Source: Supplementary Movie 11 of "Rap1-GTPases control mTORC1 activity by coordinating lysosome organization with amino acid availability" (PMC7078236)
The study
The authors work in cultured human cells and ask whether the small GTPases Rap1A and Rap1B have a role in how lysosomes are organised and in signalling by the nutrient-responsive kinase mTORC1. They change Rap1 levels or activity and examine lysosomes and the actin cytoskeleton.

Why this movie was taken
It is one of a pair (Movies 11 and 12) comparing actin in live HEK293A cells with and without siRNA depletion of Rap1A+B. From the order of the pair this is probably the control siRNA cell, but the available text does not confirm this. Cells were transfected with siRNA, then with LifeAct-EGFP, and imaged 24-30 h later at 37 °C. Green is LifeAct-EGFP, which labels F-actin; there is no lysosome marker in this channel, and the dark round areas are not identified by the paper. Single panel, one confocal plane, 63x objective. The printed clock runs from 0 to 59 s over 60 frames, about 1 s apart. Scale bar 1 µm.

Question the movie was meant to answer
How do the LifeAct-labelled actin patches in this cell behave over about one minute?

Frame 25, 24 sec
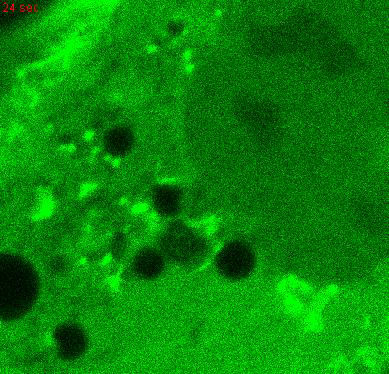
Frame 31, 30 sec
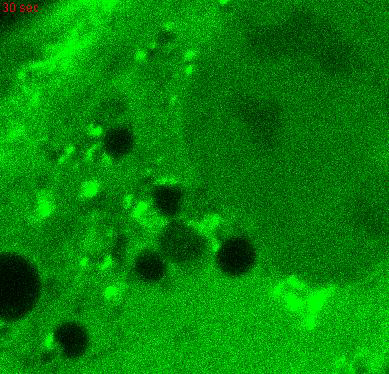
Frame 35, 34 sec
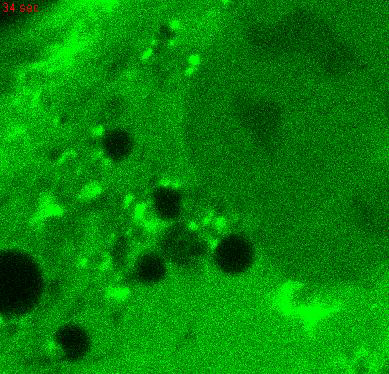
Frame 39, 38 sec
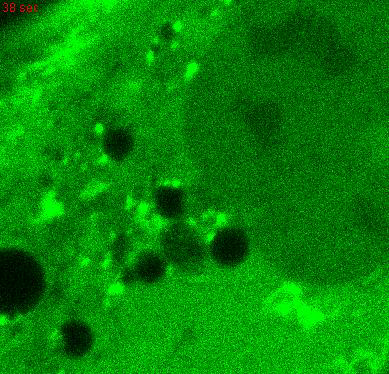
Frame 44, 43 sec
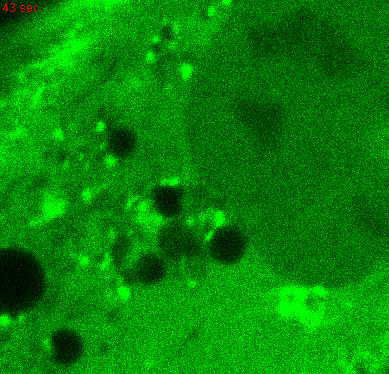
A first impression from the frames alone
A compartment membrane stays flat under its actin cap while the cap weakens and narrows. Seen: the compartment is rounded elsewhere but has a nearly straight edge beneath a flat actin cap. The cap is wide around 21-26 s, narrows to a spot near 51-52 s and is a dim line by 58 s, while the edge stays about as flat. Inference: actin may have set the shape while residual filaments, a coat, membrane tension or an unseen neighbour holds it, or the flat edge may itself recruit actin. A stable flat domain on an otherwise round compartment is not explained by the background.

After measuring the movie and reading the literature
Flat-sided vacuole under a fluctuating actin patch
One small dark compartment has a flattened edge beneath an actin patch, but it is flat on two other sides as well and its top edge looks rounder again as the patch weakens, so the movie does not show a membrane zone that stays flat independently of actin.

What is missing comes first. The claim of a membrane face that stays flat without actin needs a moment without the cap, a membrane marker and depth. The movie has none: the cap ends as strong as it began. Two tests for persistence that could be run both failed, lag asymmetry (p = 0.60) and flatness late versus early at matched cap signal (p = 0.39).

I tracked the compartment through 60 frames. The cap and flat edge are there. The LifeAct bar lies about 0.35 µm above the edge, and the edge travels with the compartment. The cap widens near frame 21, is strongest at frames 37-46 and is about half its greatest width at frames 52-53.

Two parts of the description fail. The compartment is not round elsewhere: with a circle scored as 1, the bottom is 1.21, but left is 0.32, right -0.24 and top 0.38. Three of four faces are flat or concave, and the right one has no bright actin beside it. Nor does the top stay equally flat: it goes from 0.61 to 0.15 near the cap's maximum and back to 0.39. This covaries with the cap, but the strength depends on the measure: r = -0.60, p = 0.12 with total cap; r = -0.92, p < 0.001 with brightness beside a threshold edge; r = -0.62, p = 0.14 with a gradient edge.

Glare is a real concern. A round disc under a matched bar can read 0.36 by threshold, and lower by gradient. The measured minimum of 0.15-0.23 is below any matched disc, so I think the flattening is partly real, but the margin is modest.

The covariation is not a general rule. Among six compartments, the brighter face followed its neighbour in time by threshold in two (this one and the capped vacuole in Movie 12), not in three, and with the opposite sign at a notched vacuole; by gradient none reached significance. Movie 12's cap does not fade, and Movies 9 and 10 lack suitable vacuoles, so persistence was testable in none of three other movies.

The simplest account is one non-spherical compartment among close neighbours, with an actin patch and its glare adding to the flatness of the top. Contact and force are inferred, not seen. The paper uses this cell only to measure patch displacement (Supplementary Fig. 11d-e); Fig. 4 and the text passages read do not treat vacuole shape. Actin patches on large endosomes with mechanical roles are known. This is an ordinary, low-interest shape effect.

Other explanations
1. Stable flat domain held without actin (coat, tension, WASH/retromer platform), 6%. For: at equal cap signal the edge is flatter late than early (0.38 vs 0.56, n = 8 and 19 frames of one object; same direction at two other thresholds, 0.62 vs 0.91 and 0.13 vs 0.40). Against: early-late residual p = 0.39; cap always present; edge re-rounds.
2. Actin is the main shaper and shape relaxes with a delay, 12%. For: correlation best at 0 to +6 s. Against: lag asymmetry p = 0.60; flat right side has no cap.
3. Glare alone explains the top, 15%. For: at blur 4-4.5 px and a close bar a disc reads 0.36-0.49 by threshold, and the maximum-gradient edge can be flattened to about 0.1; six compartments all show lower curvature beside brighter surroundings (r -0.18 to -0.74 over angle), which glare would also produce. Against: measured minimum 0.15-0.23 by threshold is lower than any matched disc, and the matched disc hardly changes with cap strength.
4. Neighbour or out-of-plane organelle pressing on the top itself, included in the best account for the other sides but not visible at the top; not excluded.
5. File or camera artefact, under 2%: no frame jump, edge moves with compartment.

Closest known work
Nearest opened: PMC11498936 (passages): Arp2/3-actin patches on large late endosomes sit at the rear of moving vesicles and actin remodelling forces aid fusion. Same: a patch apposed to a large endosome with a mechanical role. Differs: mouse yolk sac endoderm, and no flat face following patch strength in the passages read.
PMC3380866 (opened, passages): discrete WASH domains on enlarged endosomes become one crescent after actin loss. Same: local actin-nucleating domains; differs: no edge curvature.
PMC5927470 (opened, passages): retromer-WASH-Arp2/3 patches on the Coxiella vacuole, dispensable for vacuole stability; differs: infection, no curvature.
PMC5915599 (abstract only): reconstituted Arp2/3 actin bends lipid vesicles; in vitro.
PMC9274145 and PMC6028553 (abstracts only): confined branched actin at endosomal buds; HRS-WASH subdomains.
Left as new: only a one-object record of a top edge whose apparent curvature varies with its patch within a minute.

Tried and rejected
Fixed row artefact (rejected). Shape memory (not supported). A general rule that curvature follows neighbouring actin in time (not supported: 2 of 6 faces by threshold, 0 of 6 by gradient, 1 with opposite sign). Maximum-gradient edge as a glare-free measure (rejected: models flatten it too). Glare alone (not excluded, but matched discs stay rounder by threshold than the measured minimum). One off-pattern result: a plain, uncapped side of the right-hand vacuole gave r = -0.37, p = 0.035 by gradient, so such p values occur without a cap. First crop was centred on the dim vacuole and missed the cap; redone in a check.

